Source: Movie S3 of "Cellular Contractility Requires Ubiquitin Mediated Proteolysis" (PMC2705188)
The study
The authors use time-lapse microscopy of cultured cells to examine how microtubules, the RhoA pathway and protein degradation relate to cell contractility, in attached, detached and dividing cells.

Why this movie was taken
It is part of the tests on cells not attached to a substrate. Unsynchronized NIH3T3 mouse fibroblasts, which normally grow attached, were detached with trypsin and plated on glass without drug (left, "Control") or with nocodazole (right), which impairs tubulin polymerization and so depolymerizes microtubules; the methods give 2 µM. Top row: transmitted light. Bottom row: the same fields in fluorescence, labelled α-tubulin; probably mCherry-α-tubulin, which the authors express stably in NIH3T3 cells, although the caption does not name the tag. The printed clock runs from 0 to 70 min, roughly 1 min per distinct frame if evenly spaced. No scale bar is given.

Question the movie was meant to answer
How do the shape and the attachment to glass of detached cells change over time, and does this differ between cells with and without nocodazole?

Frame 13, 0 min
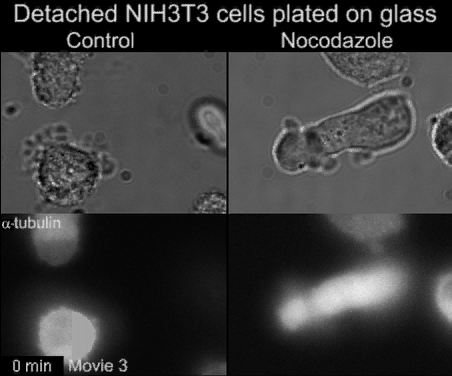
These trypsinized fibroblasts have lost their anchorage, so their shape now depends largely on the actomyosin cortex, a contractile shell under the membrane that squeezes the cytoplasm. Where the membrane tears away from the cortex, or the cortex ruptures, pressure inflates a bleb, and a new cortex normally assembles inside and retracts it. To spread, a cell must engage integrins with the glass and push out actin-driven protrusions. From other work, microtubules restrain contractility partly by holding the RhoA activator GEF-H1 inactive; depolymerizing them frees it, and RhoA drives myosin II through ROCK. The movie tests whether detached cells without microtubules can still settle and spread.

At the start, neither group has spread. The main control cell is compact, with clusters of small blebs around part of its margin, suggesting a cortex under tension all around. The central nocodazole cell is already polarized: a neck separates a small lobe from a long body, with blebs gathered near the neck. Tubulin fills both lobes, so they probably share cytoplasm, squeezed by a local contractile ring. An asymmetric division is possible but less likely. Tubulin looks diffuse in both conditions, but these thick, blurred cells would hide individual microtubules, so depolymerization cannot be confirmed here.

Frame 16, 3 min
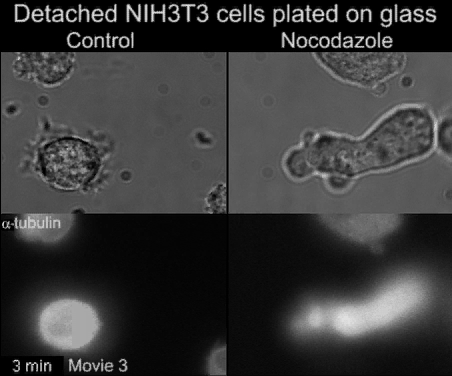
The microtubule-depleted cell is shifting cytoplasm between its two compartments, as expected if contraction is strong and uneven around its cortex. Over the first two minutes its small lobe swells into a rounder, tubulin-rich ball while the tubulin-poor gap at the neck widens. By 3 min the lobe has shrunk to a dimmer tip, a fresh bleb bulges from the flank beside the neck, and a bend indents the long body. Probably the lobe's own cortex contracted and drove its contents back through the neck, while pressure escaped where the cortex was weak. This rapid reversal supports a shared cytoplasm and makes asymmetric division still less likely. Similar shape oscillations are known in other detached cells treated with nocodazole. Tubulin here mainly tracks cytoplasm, although tilting or focus changes could alter its brightness.

The control cell stays round and does not spread. Its small marginal blebs rearrange from minute to minute, so its cortex is active, but without one dominant constriction.

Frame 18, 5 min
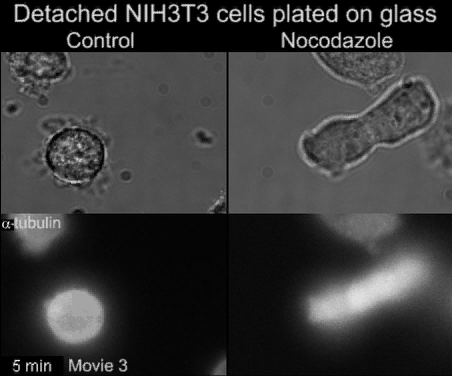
The microtubule-depleted cell has finished reabsorbing its small lobe, and its constriction now lies at mid-body. By 4 min the lobe has merged into the body and the old neck is gone; by 5 min the flank bleb has shrunk to a nub and the former bend has become a shallow waist indented on both sides. Probably cortex rebuilt inside the lobe and bleb pulled them in, while actomyosin gathered into a belt farther along the cell. A travelling band of contraction would look like this, but so would one zone relaxing as another tightens. Tubulin runs unbroken through the waist, so the two halves still share cytoplasm. The lobe's complete return all but excludes the asymmetric division considered earlier.

The control cell rounds up further and keeps its fringe of small, changing blebs, consistent with fairly even cortical tension. It also shifts position without spreading, so it is probably not yet firmly attached to the glass.

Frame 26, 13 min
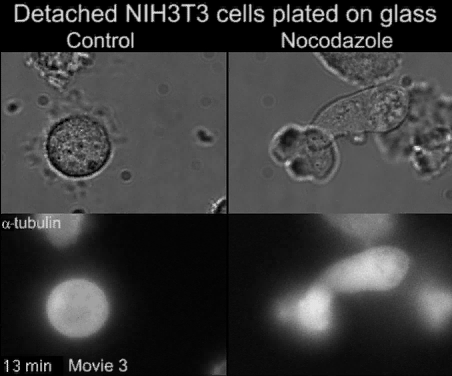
The microtubule-depleted cell has begun another round of constriction and expulsion, as expected if its cortex contracts unevenly over and over. The mid-body waist lasts to 7 min, when tubulin already gathers in a small ball at one blebbed tip. By 8 min that end has shrunk around the ball and another bleb has swollen from mid-flank, and by 9 min the end has refilled into a lobe behind a neck. Through 13 min the lobe keeps changing its blebs, while the other half becomes a smooth, tapering body that bends against it. Probably actomyosin at the neck drives cytoplasm into the lobe, whose weak cortex repeatedly gives way. Tubulin remains continuous across the narrow junction. The body's sharper tubulin edge may mean it has settled nearer the glass, though focus or tilt could explain that.

The control cell stays round and unconstricted, its tubulin disc only about 5% wider in diameter than at 5 min. Its fringe now looks partly like short radial projections, so my earlier reading of it as blebs was too firm; some may be filopodia probing the glass. It has not clearly spread.

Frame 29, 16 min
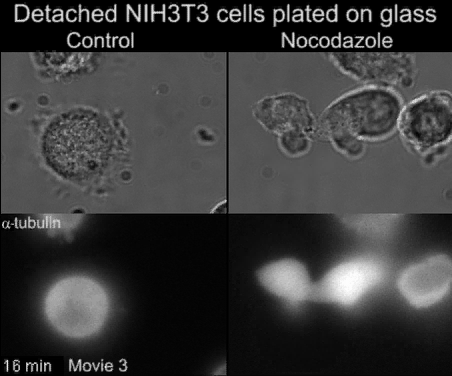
The microtubule-depleted cell tightens its neck again and sends out blebs on both sides of it, consistent with a constriction that raises pressure in both compartments. At 14 min the lobe is swollen and mostly smooth in outline, with tubulin gathered at its tip and by the neck. By 15 min it is lumpy again and the junction has broadened, and by 16 min the junction is a thin bridge, still carrying tubulin, with fresh blebs beside it on lobe and body. The lobe's tubulin edge is now sharp while the body's has blurred, so the cell probably rocks on the glass; this undercuts my suggestion that the body had settled. Neither compartment shows a clear dim nucleus, whereas a neighbouring nocodazole cell does at 16 min. The nucleus may be hidden by out-of-focus tubulin, or its envelope may have broken down, as in mitosis; the movie cannot tell.

The control cell remains unconstricted. Its sharp, dark border fades at 15 min and is a granular outline by 16 min, while its fringe thickens on one flank, but the tubulin disc barely changes. It may be starting to push out a thin, tubulin-poor margin, though a focus shift could contribute.

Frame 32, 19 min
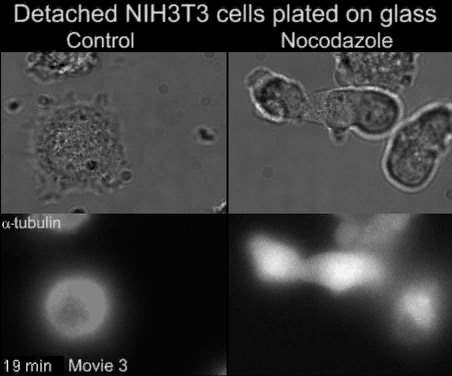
The control cell is now probably starting to spread, pushing a thin margin out beyond its main body. Its sharp round border was already gone at 16 min; by 19 min its edge is flatter and more ragged, and short projections extend from one flank to nearly the whole circumference. Its tubulin disc widens by only about 7% in diameter, so the new margin is probably built by actin, with filopodia or small ruffles engaging the glass before the cell body flattens much. That this margin persists and grows over several frames makes a focus shift a weaker explanation.

The microtubule-depleted cell keeps deforming without spreading. Its lobe compacts by 17 min, then bends into a hook with tubulin in two pockets at 18 min, and refills by 19 min. Tubulin fades between lobe and body at 18 min but bridges them again at 19 min, so the squeeze is reversible. The body's flank bleb has shrunk to a nub. A neighbouring nocodazole cell, previously round, has elongated, become indented and drawn its tubulin to one side, so uneven contraction is probably not unique to the central cell.

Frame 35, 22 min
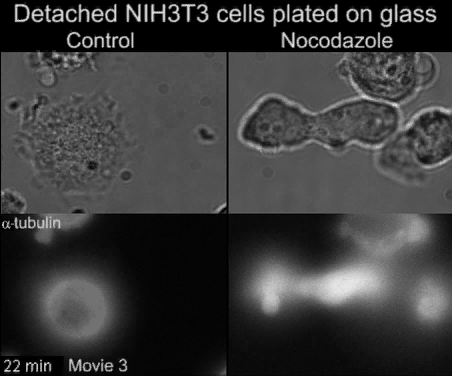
The microtubule-depleted cell relaxes part of its constriction after swinging its lobe about the neck, so that lobe is probably not anchored to the glass. The lobe is smooth at 20 min, folds toward the opposite flank by 21 min with tubulin packed into one spot, and realigns by 22 min across a wider neck. Tubulin is now stronger in the body and weaker in the lobe, apart from a small pocket, so cytoplasm has probably flowed back, though tilt could contribute. The flank bleb swells at 21 min, then merges into a low bump, suggesting that new cortex drew it in. Both nocodazole neighbours also deform: one compacts beside a pale, tubulin-poor lobe, and the other extends a large bleb containing tubulin.

The control cell keeps spreading, its ragged margin broadening as its outline fades. Its tubulin forms a ring around a dimmer, probably nuclear, region, consistent with flattening. A neighbouring control cell also blebs, so blebbing alone does not distinguish the treatments.

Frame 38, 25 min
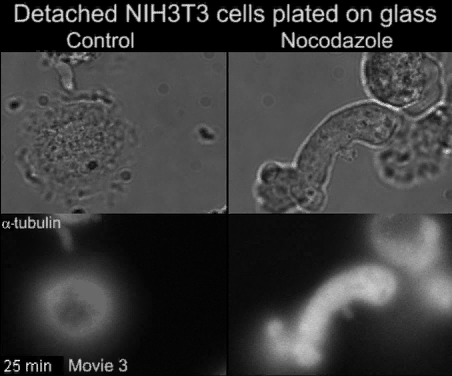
The microtubule-depleted cell has driven cytoplasm out of its lobe and into a long, smooth, curved body, another reversal of its constriction. At 23 min the lobe folds and bulges beside a tight neck. By 24 min it shrinks while the body lengthens, and by 25 min it is a small, multiply blebbed cap at the body's bent end. Tubulin now fills the body evenly from end to end, so contraction has probably shifted from the neck to the lobe's cortex. The flank bump has become a crumpled nub with some tubulin, as a retracting bleb would. Even with the body in focus no dim nucleus is evident in it; the nucleus may lie in the lobe, be hidden, or have lost its envelope in mitosis.

The control cell's margin now raises short ridges along separate arcs of its edge, probably actin ruffles, which fits active spreading. Its tubulin ring stays nearly the same width. A neighbouring control cell extends a tubulin-containing finger, so unspread controls still deform locally.

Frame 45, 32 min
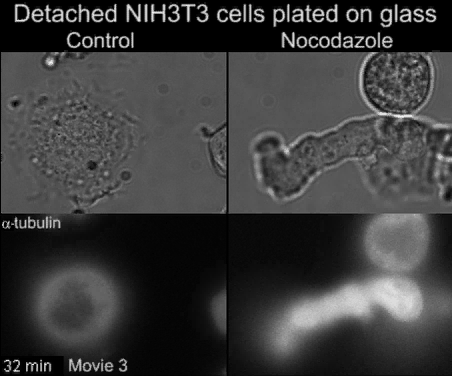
The microtubule-depleted cell now constricts at more than one site, so its contractile zone is not fixed at the original neck. Its lobe refills with tubulin at 26 min, elongates, and is set off by a tight neck at 28 min. By 30 min the body is pinched too, and at 31 min its far end is a tubulin-rich ball beside a small bright bump. By 32 min tubulin runs continuously between them again. Probably a second actomyosin belt squeezed the body, then relaxed, although bending out of focus could exaggerate the gap. The neighbour touching that end loses its pale lobe and briefly bulges at 30 min, but is a smooth sphere by 31 min, so depleted cells can also regain an even shape.

The control cell's ruffles come and go along its edge, and its margin becomes more angular and spiky, as if anchored at scattered points. Its tubulin ring is now sharper and slightly wider around a broader dim centre, so flattening has probably reached the cell body. The neighbouring control cell has withdrawn its finger.

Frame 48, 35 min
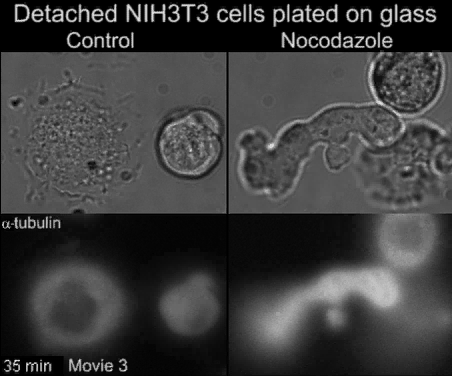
The microtubule-depleted cell goes through another quick squeeze and release, pushing cytoplasm toward both ends and then letting it back. At 33 min its middle thins and tubulin gathers in the two ends, while blebs cap the lobe. By 34 min the lobe is a compact ball behind a neck, yet tubulin already runs through again, and by 35 min the neck has widened. The flank nub has become a small round bleb on a narrow stalk. It holds tubulin, so it probably filled with cytoplasm before its base tightened. The spherical neighbour turns angular and bulges at 33 min, then rounds up again.

The control cell keeps spreading: ruffles and spikes now ring most of its margin. Its tubulin area has nearly doubled since 16 min, while its peak brightness has fallen by nearly 40% and its total signal by only about a tenth. The cell body is therefore probably thinning as it flattens; bleaching alone would not widen it. A second control cell drifts in, rounded with one tubulin-containing bleb, so it is probably not firmly attached and controls are not settling in step.

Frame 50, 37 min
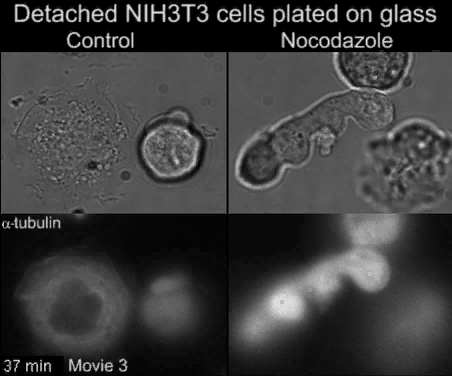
The control cell's spreading now carries tubulin into its margin. By 37 min the tubulin outline has widened and become angular, with a faint point reaching a corner of the thin margin, and long, nearly straight edges run between such corners. Those edges are probably under tension between adhesions. The tubulin could be free subunits or growing microtubules, since no filaments are resolved. The second control cell moves close to it, stays rounded and changes its bulges, so it is still probably unattached.

The microtubule-depleted cell squeezes and releases again within two minutes. At 36 min its lobe tightens into a tubulin-rich ball, with a small bleb beside the neck and the flank bleb a smooth sphere. By 37 min the lobe is longer and dimmer, its junction is broad, and a bright bulge swells from the adjoining flank, probably filled by expelled cytoplasm, though overlap in depth could exaggerate it. The flank bleb has crumpled, as in retraction. The body's end has separated from its blebbing neighbour but still touches the round one, so it is still not firmly anchored.

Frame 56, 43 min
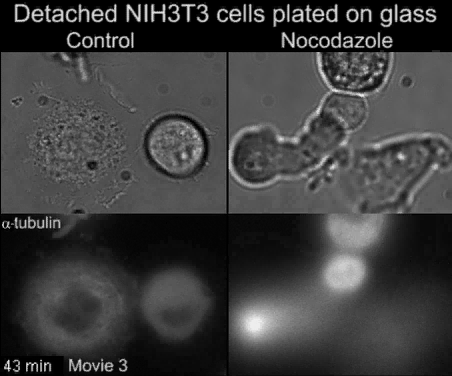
The microtubule-depleted cell now squeezes itself into several compartments at once, with actomyosin probably tightening at multiple belts. At 38 min its body is a smooth tube behind a tight lobe, but a notch already sets off a rounded, tubulin-rich far end. By 39 min the body is a chain of bulges, and by 43 min a sharp constriction sets off the far ball against the round neighbour. This ball stays in focus from 41 min while the rest swings and blurs, so the cell probably pivots about that end, held by the neighbour or the glass. Defocus could therefore explain the dim tubulin between the ends, and separation is not shown. The flank bleb ends as a crumpled, branched cluster. The blebbing neighbour stretches into an angular, tapered shape.

The second control cell withdraws its bulges and balls up: its tubulin disc shrinks to about 70% of its 37-min width at 39 min, within a thick refractile border, as if it stood tall and showed only a cap in focus. It then re-expands to about a fifth wider than at 37 min, with a few short spikes at its edge by 43 min, so it is probably starting to attach. The first stays flattened with shifting ruffles; at 42 min a thin tubulin-bearing arc appears outside its ring and is gone by 44 min, probably a ruffle.

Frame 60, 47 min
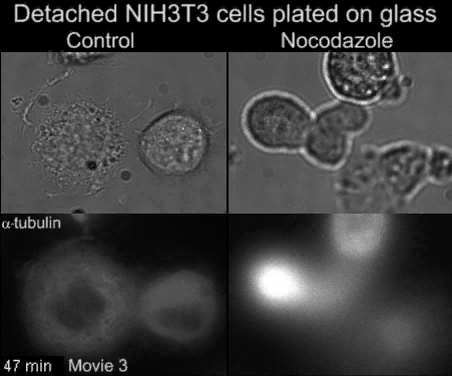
The second control cell has now moved from attaching to spreading. From 44 min its thick refractile border thins, and by 47 min it has a flatter, slightly angular edge with spikes and a thin margin, while its tubulin widens around a dim, probably nuclear, region. The first control cell, already flat, keeps ruffling along changing arcs without clear widening.

The microtubule-depleted cell again redistributes its cytoplasm. The middle compartment narrows at 44 min, partly merges with the lobe by 46 min, then is pinched off anew by 47 min, making three compartments. The lobe ends swollen and tubulin-rich while the far ball dims and blurs, probably because contraction drove its contents back, though tilt could contribute. That ball is therefore not a lasting anchor. The crumpled flank cluster moves away from the cell and is gone from its side by 47 min, so my retraction reading is weakened: it may have been shed, or hang by an unseen tether. The angular neighbour becomes segmented, and the round one sprouts new blebs.

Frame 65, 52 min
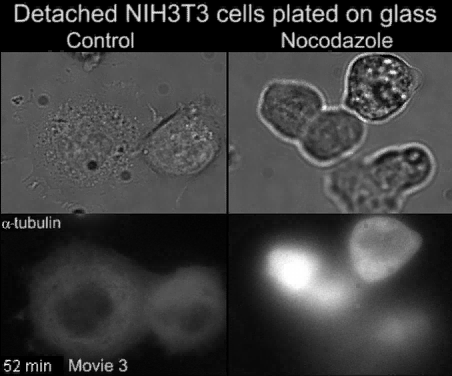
The microtubule-depleted cell relaxes one of its constrictions, going from three compartments to two, so the extra belt at 47 min was transient. Tubulin surges into the far ball at 48 min, returns mostly to the lobe by 49 min, and fills a bridge between them at 50 min. By 52 min the lobe has shrunk and the other compartment is rounder and richer in tubulin, probably because contraction around the lobe pushed cytoplasm across, though tilt and a lobe often too bright for the display could exaggerate the exchange. The crumpled cluster lies still, away from the cell, while the cell moves, so it was probably shed. The round neighbour's flank blebs give way to a pointed bulge containing tubulin, with a thin pale cap. This is probably a broad bleb; a first spreading edge is possible but unproven. The segmented neighbour becomes a more continuous, bent body.

The second control cell keeps spreading and sharpens its corner toward the first. A straight, dark edge lengthens from that corner, probably a ruffle or a margin under tension between adhesions. Its tubulin outline widens slightly. The first control cell stays flat but has probably begun to move: its nucleus shifts a little toward the second cell while the tubulin edge on its far side draws in.

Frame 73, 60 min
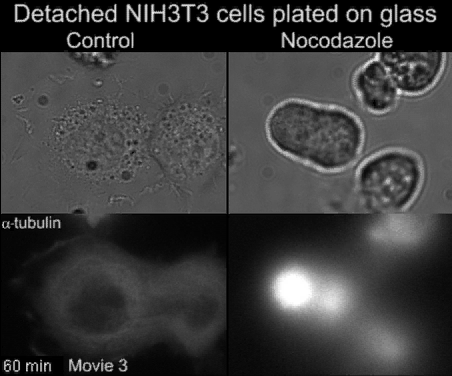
The microtubule-depleted cell loses and regains its constriction more than once, so even a deep furrow is reversible. The neck tightens between two balls at 53 min and broadens by 56 min. A smooth oval at 57 min gives way to a clear waist with two tubulin peaks at 58 min, another smooth oval at 59 min, and a shallow waist with two peaks at 60 min. Probably an actomyosin belt relaxes and re-forms about every two minutes, although the ovals look shorter in tubulin than the waisted shapes, so a tipping dumbbell could produce part of this. Tubulin stays brighter in the half farther from the round neighbour, though depth could exaggerate this.

That neighbour withdraws its pointed bulge, so the possible spreading edge is now unlikely. It squeezes out a tubulin-rich ball at 55 min, then swings away with a blebbed lobe by 59 min. The bent neighbour becomes compact.

The second control cell flattens: its refractile outline fades, spikes radiate from its margin, and its tubulin broadens. The first control cell keeps shifting toward it, its nucleus advancing by about a fifth of a nuclear diameter since 52 min as its far tubulin edge draws in. Tubulin-containing arcs stand well outside that edge from 57 min, where ruffles lie, so a thin ruffling margin still extends beyond the cell body.

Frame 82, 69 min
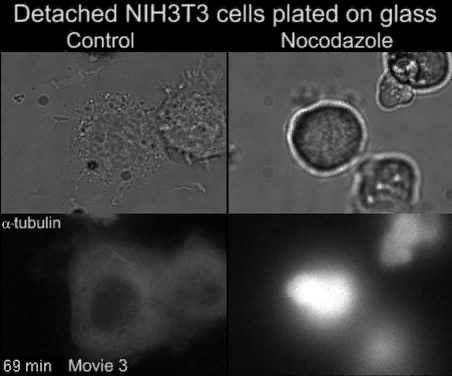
The first control cell pulls in the side away from the second control cell while its body keeps moving toward that neighbour. A tubulin-containing arc lies far outside its ring at 64 min, where a ruffling rim stands. Between 65 and 66 min that rim sweeps in close to the body, and afterwards the margin and tubulin outline there stay straight, probably under tension between adhesions. Since 60 min its far tubulin edge has drawn in by more than half a nuclear diameter and its nucleus has advanced by nearly half, so the whole cell is probably translocating. From 62 min a short straight bar stays fixed in place as the margin withdraws past it, probably a retraction fibre or an adhesion remnant. The second cell keeps ruffling.

The microtubule-depleted cell loses its waist by 62 min, overlaps as two compartments from 63 to 66 min, then looks round by 69 min. Its tubulin is still lobed and blurred blebs lie beside it, so it has probably tipped upright, and true rounding is unproven. The lower neighbour extends a blebbed lobe and then largely withdraws it, still without spreading.

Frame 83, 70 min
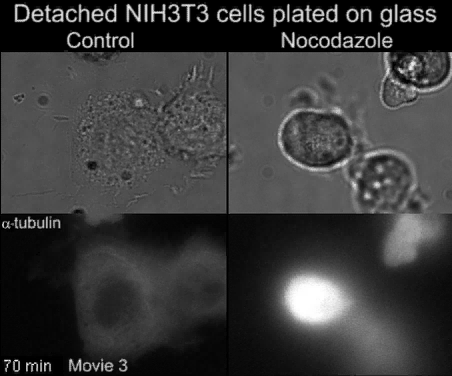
The central microtubule-depleted cell is still reshaping itself rather than settling. Within this minute its two tubulin lobes become one compact mass tapering toward the lower neighbour, and its outline turns from round to oval. Its compartments may have merged as a constriction relaxed, but if it is standing upright they could simply be stacked. Blurred blebs remain beside it, so its cortex is probably still under uneven tension. The lower neighbour bulges on two sides, and its dim tubulin stretches toward the central cell. Overlap or blur could explain this band, so shared cytoplasm is not shown.

The control cells stay flat. The first cell's tubulin edge draws in slightly more on the side away from its neighbour. The short bar left outside its straight margin has not moved, and a long, faint line also runs outward from near the margin, so the withdrawing edge has probably left retraction fibres on the glass; the mobile ridges there, by contrast, have gone, as ruffles do. The second cell's dark edge gives way to spikes.

By 70 min, both followed controls have spread, but no nocodazole cell in view has. This fits microtubules restraining contractility, although RhoA and myosin were not imaged and few cells were followed.

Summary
A detached fibroblast's shape reflects a contest between its contractile actomyosin cortex and its ability to grip the glass and spread. The first control cell begins compact with small blebs, stays unconstricted, and probably starts pushing out a thin margin by 15–19 min. Its tubulin area nearly doubles from 16 to 35 min while its total signal falls only about a tenth, so the cell body is flattening too; ruffles and spikes ring it by then. A second control arrives rounded, grows spikes by 43 min and spreads by 47–60 min. From about 48 min the first control's nucleus moves steadily toward the second, and its far edge withdraws.

The central nocodazole cell instead squeezes cytoplasm between compartments for most of the movie. Its neck tightens and loosens within minutes, extra constrictions appear at 30–31 and 39–47 min, and its waist vanishes and returns between 57 and 60 min. By 70 min it is compact but unspread. From other work, microtubule loss releases GEF-H1, activating RhoA and ROCK-driven contraction (PMC7399486). That probably explains this behaviour, but neither GEF-H1, RhoA nor myosin was imaged.

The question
The movie answers this partly. Shape differs clearly between the followed cells: the first control goes from round (16 min) to ragged-edged (32 min) and flat (47 and 70 min), while the central nocodazole cell is constricted at 16 min, elongated at 32 min, divided into compartments at 47 min and compact at 70 min. Attachment is only inferred, from spreading in controls and from swinging and tilting in nocodazole cells; adhesions were not imaged. Both followed controls spread, but no nocodazole cell in view did. Few cells are shown, timing varies among controls, some unspread controls bleb, and microtubule loss is not directly visible. The movie therefore supports a treatment difference without measuring its frequency or cause. One caution comes from other work: suspended 3T3 fibroblasts also fluctuate slowly in shape without drug, and nocodazole did not change their faster (0.1–10 Hz) force fluctuations (PMC4275901).

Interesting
The central nocodazole cell's constriction moves, multiplies and disappears, most clearly at 5, 31, 47 and 57–60 min. Contractility may organize itself in travelling or competing zones. I am confident that the shape changes, but unsure whether one zone moves or new ones form, and late in the movie tipping could mimic a vanishing waist. Imaging myosin and active RhoA in three dimensions, with and without ROCK inhibition, would test this.

Nocodazole cells differ: one neighbour is a smooth sphere at 32 min while the central cell is deeply deformed, though that sphere blebs by 47 min. That neighbour shows a dim, probably nuclear, centre, but no nucleus is evident in the central cell. The central cell might be in mitosis: in another movie of this study (Movie S4) a mitotic NIH3T3 cell in nocodazole breaks into similar connected lobes. Blur could equally hide a nucleus, so my confidence is low. Tracking many cells with DNA and microtubule markers would help.

The second control has a corner pointing at the first by 48 min, and from then on the first moves toward it, its nucleus travelling more than half a nuclear diameter by 70 min. Contact or deposited matrix might guide this, but chance is quite possible in one pair. Comparing isolated and paired cells on patterned matrix would test this.

